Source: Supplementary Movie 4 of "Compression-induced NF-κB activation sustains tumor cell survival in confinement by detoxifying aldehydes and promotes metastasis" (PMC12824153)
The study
The authors ask how metabolic enzymes, among them the aldehyde dehydrogenase ALDH1B1, bear on the behaviour of human lung cancer cells in tight spaces such as capillaries, using cultured cells, narrow pores, microchannels and mice.

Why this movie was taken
It is one of four movies of cells in PDMS microchannels (A549 or H1299 cells, each with control or ALDH1B1 shRNA). This one shows H1299 cells expressing shRNA against ALDH1B1; the matching control is Supplementary Movie 3. Cells express EGFP (green). DAPI (blue) was added before loading and marks cells that have lost membrane integrity, scored as dead. Both colours are overlaid on a grey transmitted-light view of many parallel channels, in a single panel. Channels are 10 µm high with constrictions 8 µm wide. Cells were loaded at the inlet for 24 h, then imaged every 30 min for over 48 h according to the methods; the exact span of this file is not stated. No clock or scale bar is visible in the frames supplied.

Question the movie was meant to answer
What do ALDH1B1-knockdown cells do in narrow channels over time, and do they stay alive?

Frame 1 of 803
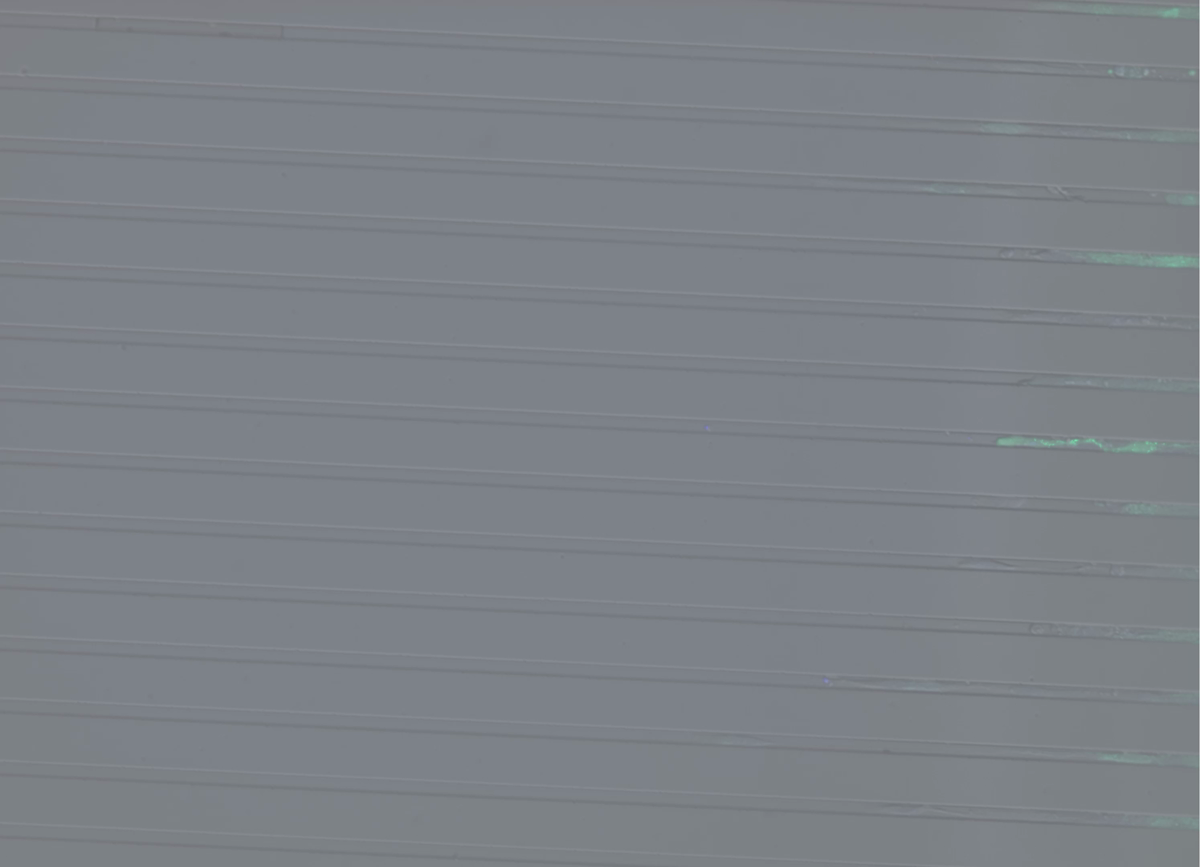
H1299 lung cancer cells with ALDH1B1 knocked down have begun to occupy a row of narrow channels that mimic the squeeze of a capillary. In other confined cells, movement depends on actin-driven protrusion and myosin contraction, and the nucleus, the stiffest large organelle, usually limits passage where a gap is narrower than itself. Squeezing can also strain membranes and raise oxidative stress. ALDH1B1 is a mitochondrial enzyme that oxidises reactive aldehydes, including products of lipid peroxidation, to less toxic acids [PMC11477306] while making NADH. Cells short of it may therefore cope poorly with confinement, which is probably what the experiment tests.

At this point the cells sit almost entirely at one end of the channels, presumably the inlet side after the 24 h loading, and the stretches ahead are nearly empty. Many have taken the channel's shape, drawn out along its axis; one strongly EGFP-positive strand, a long cell or several in file, leads with a blunt front and a thin, kinked middle. Other occupants are dim, through low expression or leakage, which EGFP alone cannot separate. In at least two channels a dim cell near the entrance is already broken into rounded, bleb-like pieces, so some injury predates the recording. DAPI shows only specks, one riding at the tip of a scout ahead of the main group, so few cells have clearly lost membrane integrity yet.

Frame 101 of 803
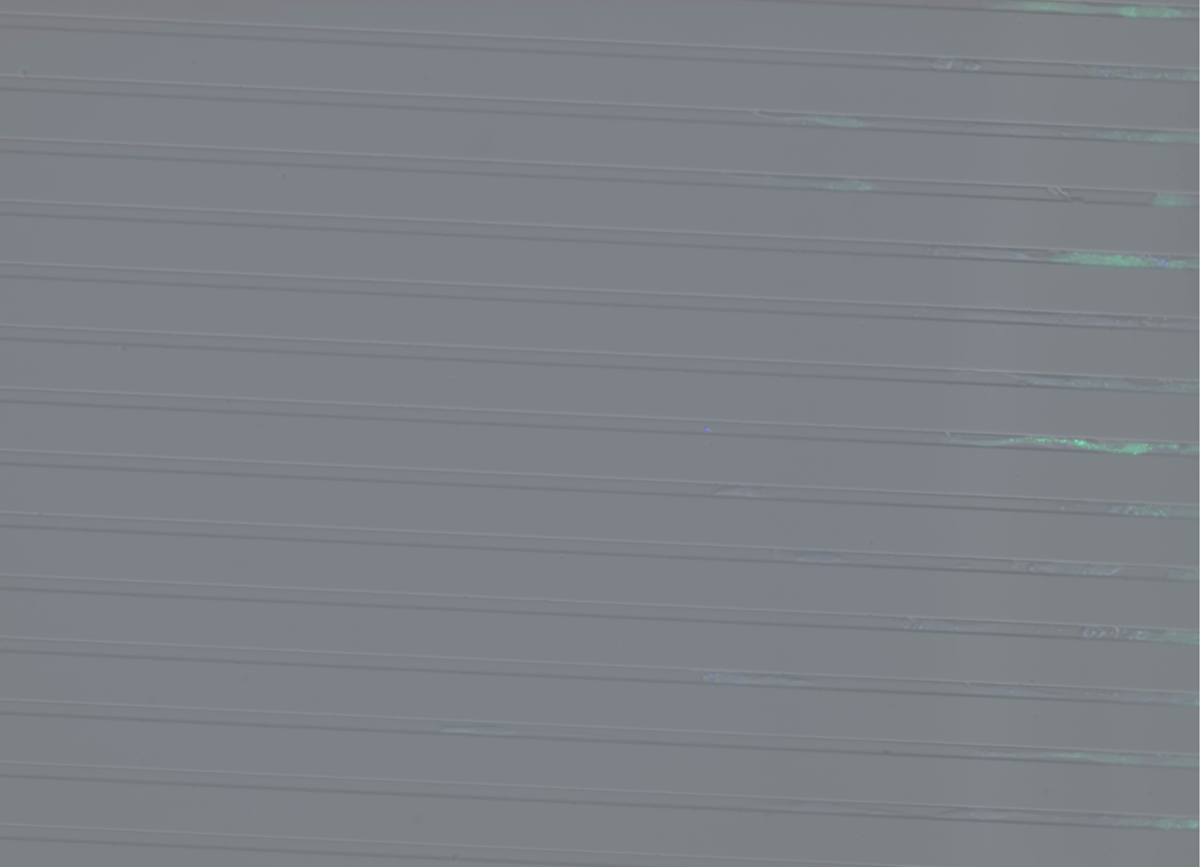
The knockdown cells can still migrate: several leave the group at the entrance and advance singly into the empty channels, while more crowded neighbours hold their place. The scouts stay drawn out along the channel and keep weak EGFP, so they move as polarised cells, probably by actin protrusion in front and myosin contraction behind. ALDH1B1 loss therefore does not prevent entry or early travel. The strongly EGFP-positive strand instead holds its body in place and extends a long, thin, tapered front, and its EGFP becomes more concentrated in bright spots, perhaps from local thickening or vesicles.

Death also starts here, in two forms. One elongated dim cell not far from the entrance shortens abruptly into a compact body and then splits into two refractile pieces that stay DAPI-negative, probably apoptosis with the membrane still closed. DAPI meanwhile appears within the rear of one EGFP-rich file near the entrance, suggesting membrane failure in a cell there, or a dead cell lying against living ones.

A DAPI speck ahead of one scout moved forward with it and vanished as the cell reached it; it was probably debris pushed along and then overrun, so it need not mark a death ahead of the group.

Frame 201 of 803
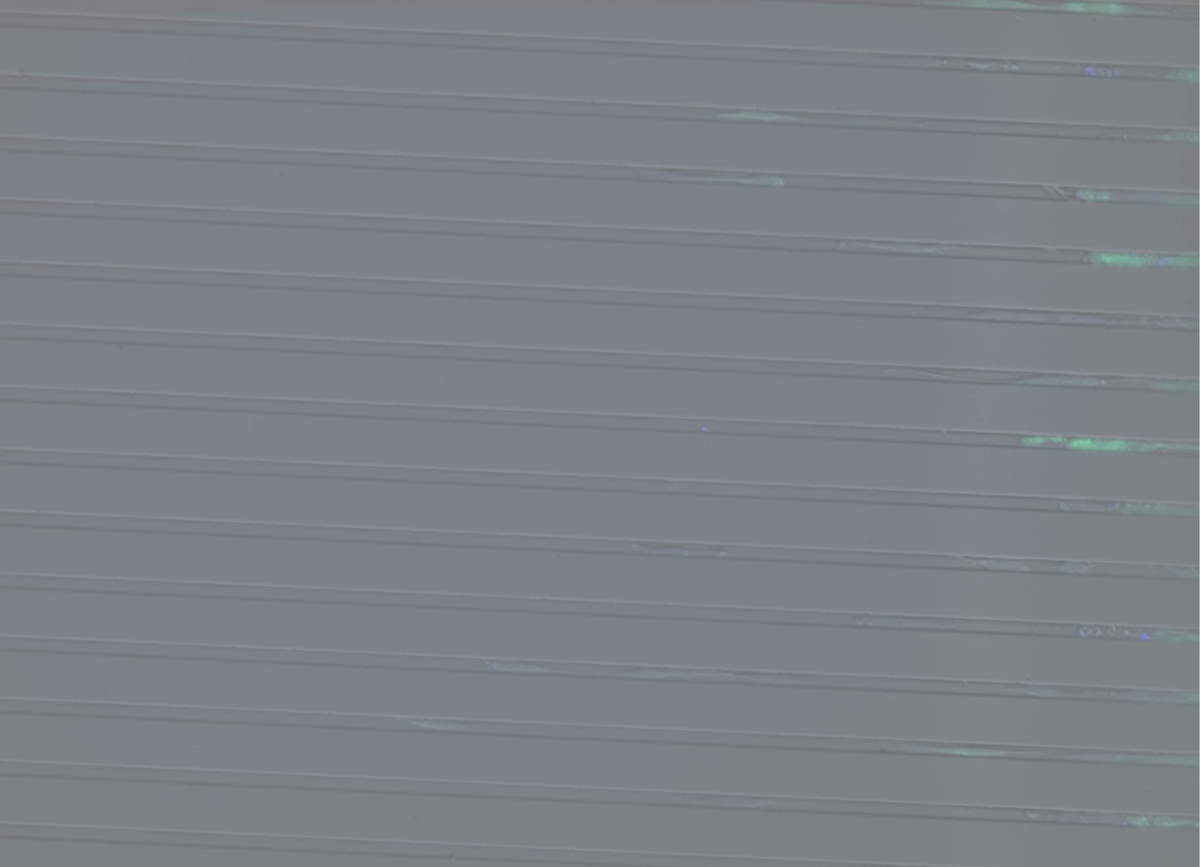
Migration and death now run side by side in the knockdown cells. Most scouts keep advancing, long and polarised, and one dim cell pulls away from the EGFP-rich file that carries DAPI at its rear. Behind it, that file's tapered front collapses late and quickly into a blunt body. The brightest strand first extends its thin front a little further and then withdraws it more gradually, leaving a small piece nearly separated from a thicker body. Both probably reflect lost front adhesion with continued myosin contraction. Because EGFP stays strong, this looks like retraction rather than lysis, though early injury remains possible.

Membrane integrity fails in two more channels near the entrance. In one, a dim EGFP cell that was already blebbed shrinks into a row of pieces as DAPI appears at its front end, so the dye arrives late in a death already under way; in the other, a DAPI spot appears at the front of an EGFP file, behind bleb-like remnants that themselves stay almost unstained. The pieces left by the cell that collapsed earlier also remain DAPI-negative. The file's older DAPI signal stays within it, consistent with a corpse among living neighbours. Confinement, crowding or ALDH1B1 loss could contribute; only the control can separate them.

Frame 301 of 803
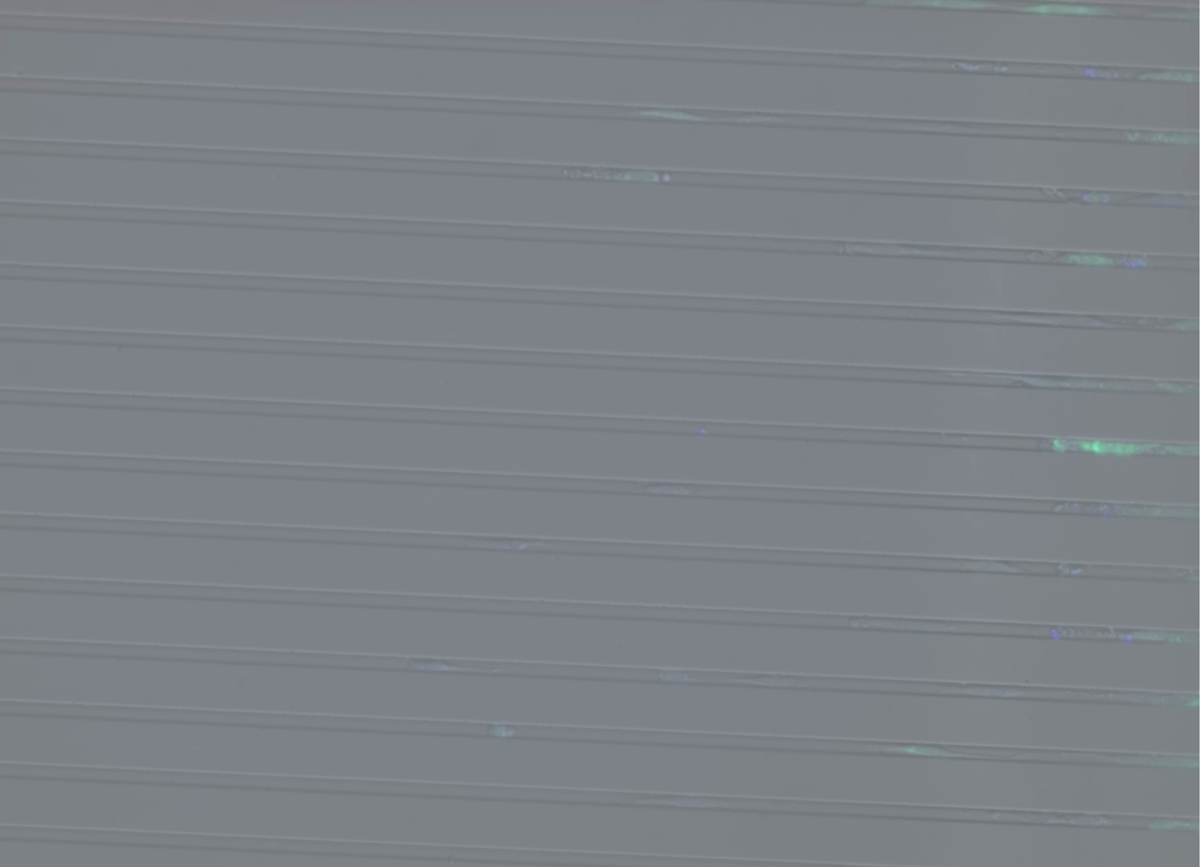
Death now spreads among the knockdown cells near the entrance and reaches the scouts. The clearest case is a compact, motionless EGFP cell that dims abruptly just as DAPI appears at its two ends, as expected when a membrane ruptures, protein leaks out and dye enters. Older bleb-like remnants in another channel jump forward and turn DAPI-positive, DAPI specks build up among granules at the front of a third file, and a further cell rounds into a granular body.

Among the scouts, one far-travelled cell pulls back early into a small rounded body that stops moving; faint DAPI starts to collect in it, so it is probably dying. In another channel a dim leader, joined by a thin strand to the EGFP scout behind it, falls back onto that scout and breaks up. Refractile blebs emerge ahead of the survivor and a DAPI fragment at its rear, while the survivor keeps advancing. It has probably squeezed past, or partly engulfed, its dying neighbour. At least two other scouts still advance.

In the DAPI-bearing file, the EGFP body whose front collapsed loses over a third of its EGFP in one step, turns granular and stops changing, without DAPI. It has probably died, so retained EGFP does not prove life. The cell behind the corpse backs out of view. The brightest strand withdraws further, still changing shape.

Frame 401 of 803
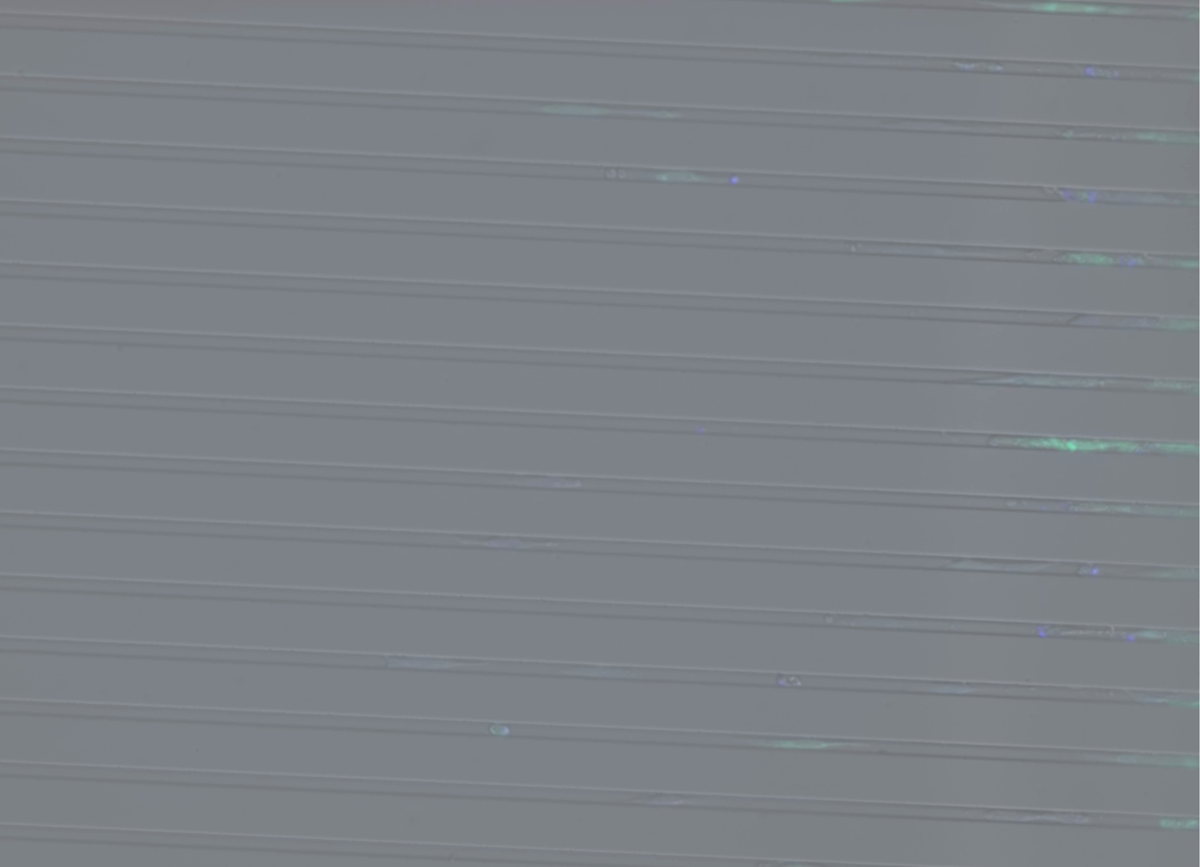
Surviving knockdown cells keep migrating and some recover, even as new deaths appear ahead and older corpses persist near the entrance. The brightest strand stops withdrawing and re-extends a front past its earlier blunt end, with strong EGFP. Its retraction was therefore reversible, which supports a contractile pause over early lysis. At least three scouts also advance, still elongated. By contrast, the EGFP body in the DAPI-bearing file stays completely fixed in shape and texture, as a corpse would.

Death remains patchy. In one channel, an elongated dim cell ahead of the entrance group abruptly rounds into a granular, bleb-like cluster, gains weak DAPI within a few images and stays put, probably an apoptotic cell whose membrane fails soon after it collapses. An intact EGFP cell advances behind it. Elsewhere near the entrance, the granular body that had rounded up resolves into a stronger DAPI spot, consistent with dye binding exposed DNA.

The EGFP scout that passed its dying neighbour backs toward the entrance, and the DAPI fragment at its rear moves farther the same way and brightens. A thin tail now spans from the scout to the fragment, so the two are probably attached. The rounded far scout remains stationary, with DAPI slowly concentrating at its rear end.

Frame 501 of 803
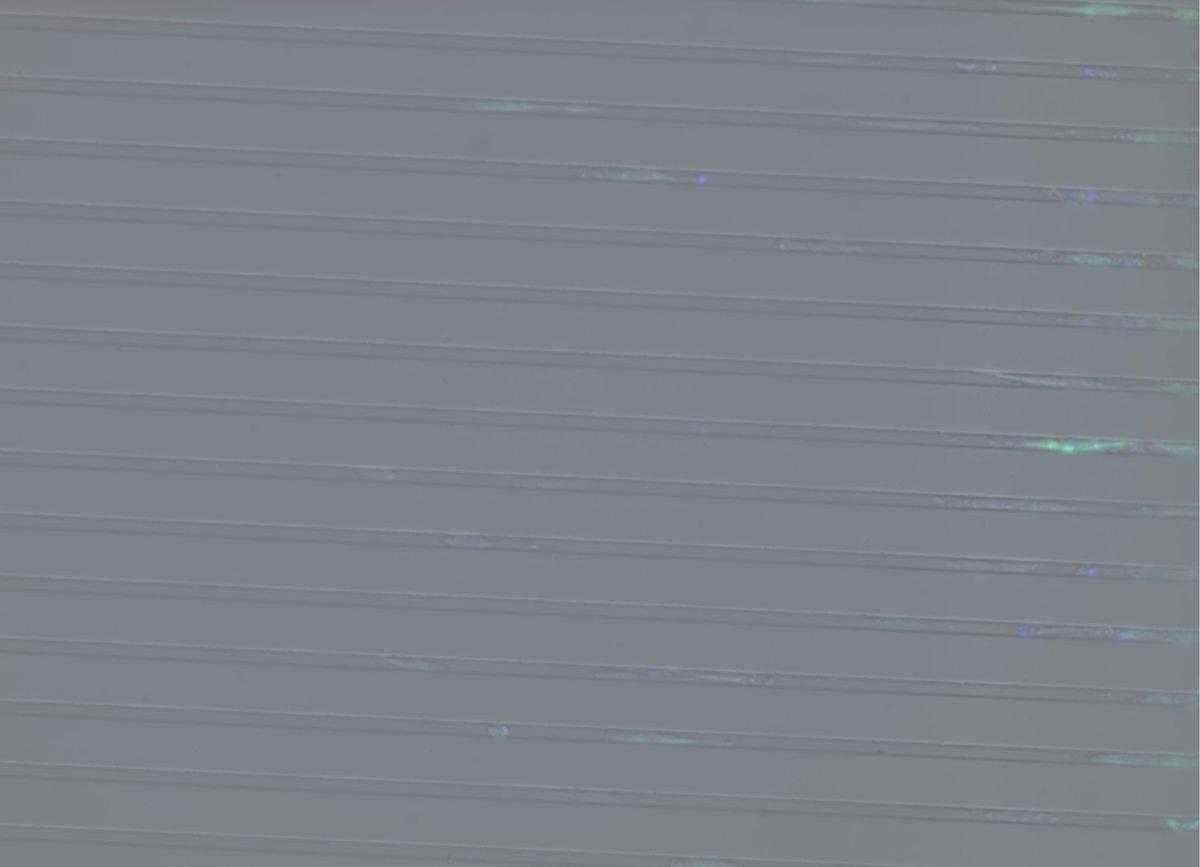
Migration by the surviving knockdown cells now dominates the interval, and it also displaces the dead. Several scouts advance while staying elongated; one dim scout makes the longest run, and an EGFP scout nearby also moves well forward. The dim cell ahead of the DAPI-bearing file starts to move again after a long pause. Actomyosin-driven movement therefore still works in this subset long after ALDH1B1 knockdown, though a few far scouts make little headway.

In one channel, the granular DAPI-weak cluster stays put until the living cell behind approaches, then shifts forward with its DAPI-positive part leading. The cluster then breaks up: the DAPI part runs on to the rear of the next cell ahead, while granules end up behind the cell that displaced them. A living cell can thus push a corpse and also slip past its pieces in a channel with little room. Elsewhere the scout that had backed up advances again, with its DAPI fragment shuttling behind it, so the fragment is not a death of the scout.

The brightest strand holds its front, then withdraws it again, so its recovery was temporary. Faint DAPI specks now lie both behind and just ahead of it, from neighbours or its own fragments. DAPI becomes clear in the rounded far scout, and older corpses near the entrance persist, with no clear burst of new deaths.

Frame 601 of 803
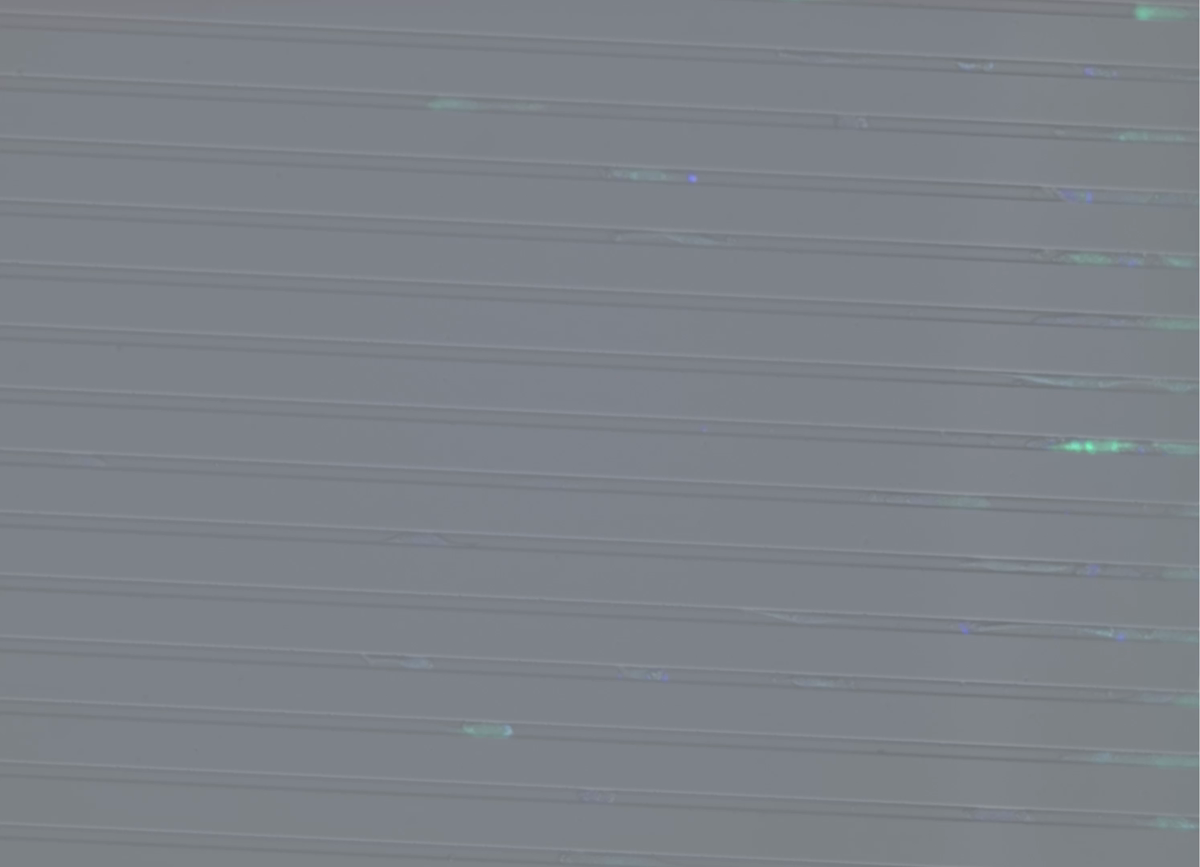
Surviving knockdown cells keep migrating, but individual cells now diverge more sharply. Far ahead, a dim scout makes another long run, so motility persists. Near the entrance, the brightest strand and another strongly EGFP-positive cell shorten and pull back while keeping their signal and changing shape, which favours contraction over death. The cell that had displaced the granular cluster reverses and backs away from it, taking some granules at its rear, while the DAPI part stays against the cell ahead.

The sharpest change follows a meeting. An elongated EGFP scout reaches the rounded dying body, nudges it forward, then quickly shortens over it, leaving the DAPI-bearing remnant at its rear end. The scout probably squeezes past or partly engulfs it; the overlap cannot separate these.

Two dim cells lose their elongated shape without clear DAPI: a far scout collapses between two images into a compact, granular body, and a long cell in another channel draws itself in more gradually. Both suggest stress or early apoptosis. The shuttling DAPI fragment follows its scout forward, then back. Pushing from the front cannot explain the forward leg, and a thin tail again spans part of the gap, so it is probably tethered, perhaps helped by displaced fluid. Older DAPI deposits mostly persist, with no clear wave of new deaths.

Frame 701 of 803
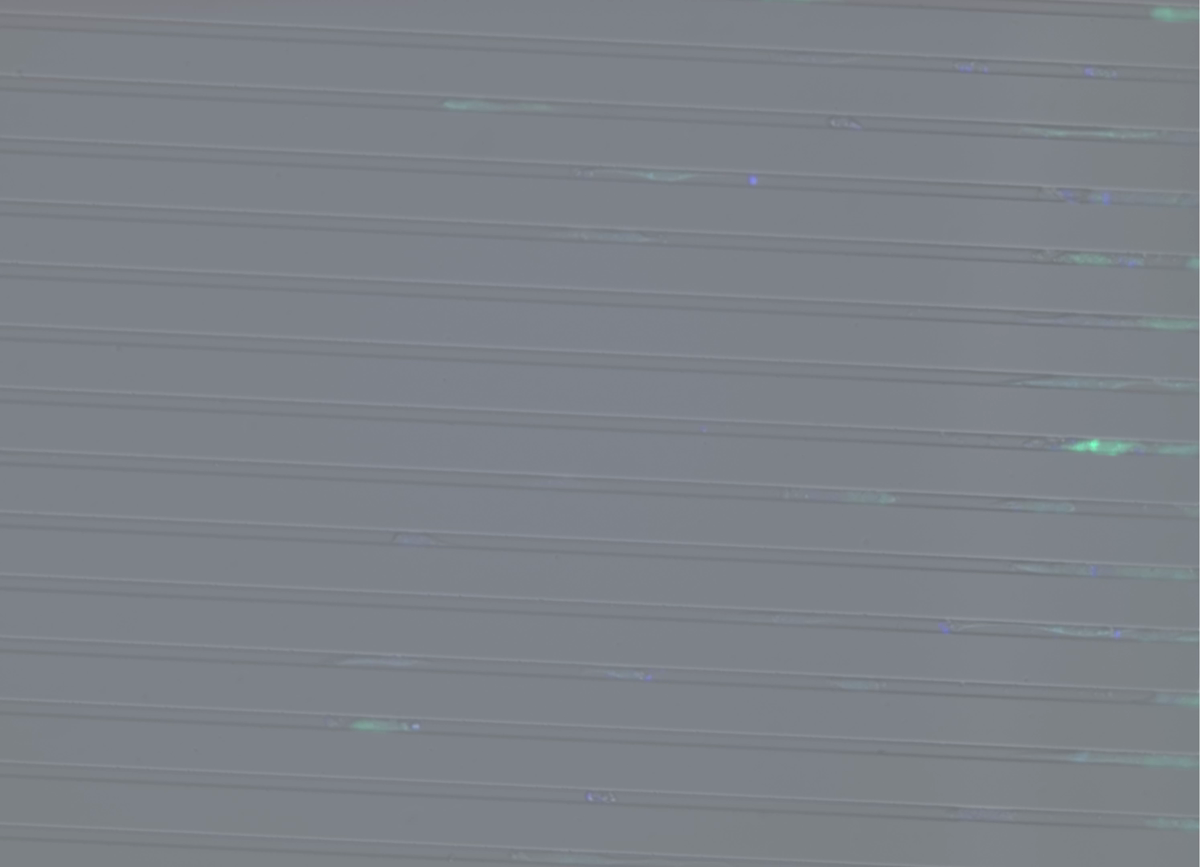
Knockdown cells are still migrating, and living cells carry dead material with them. The EGFP scout that met the rounded body re-elongates, then advances stepwise with the DAPI-bearing remnant trailing at its rear. Because the remnant moves forward with it, adhesion or partial engulfment is more likely than simple squeezing past. The shuttling DAPI fragment and its scout draw back together early and then pause together, while the scout re-extends a thin front. A fine tail still bridges the gap at times, so the fragment is probably tethered to the cell. Elsewhere an EGFP cell advances behind a train of granular remnants, and another EGFP cell follows into that channel.

The brightest strand again extends a tapered front and then withdraws it, keeping strong EGFP. Such repeated cycling probably reflects an imbalance between protrusion and contraction.

Death continues and shows its delays. The far scout that had just collapsed resolves into discrete DAPI specks, consistent with a fragmented nucleus. The dim cell that had drawn itself in breaks into refractile pieces with weak DAPI. Near the entrance, the two pieces left by the cell that collapsed before frame 101 only now turn DAPI-positive, about 45 images after the collapse, so dye entry can lag far behind the death of a cell. Older corpses persist.

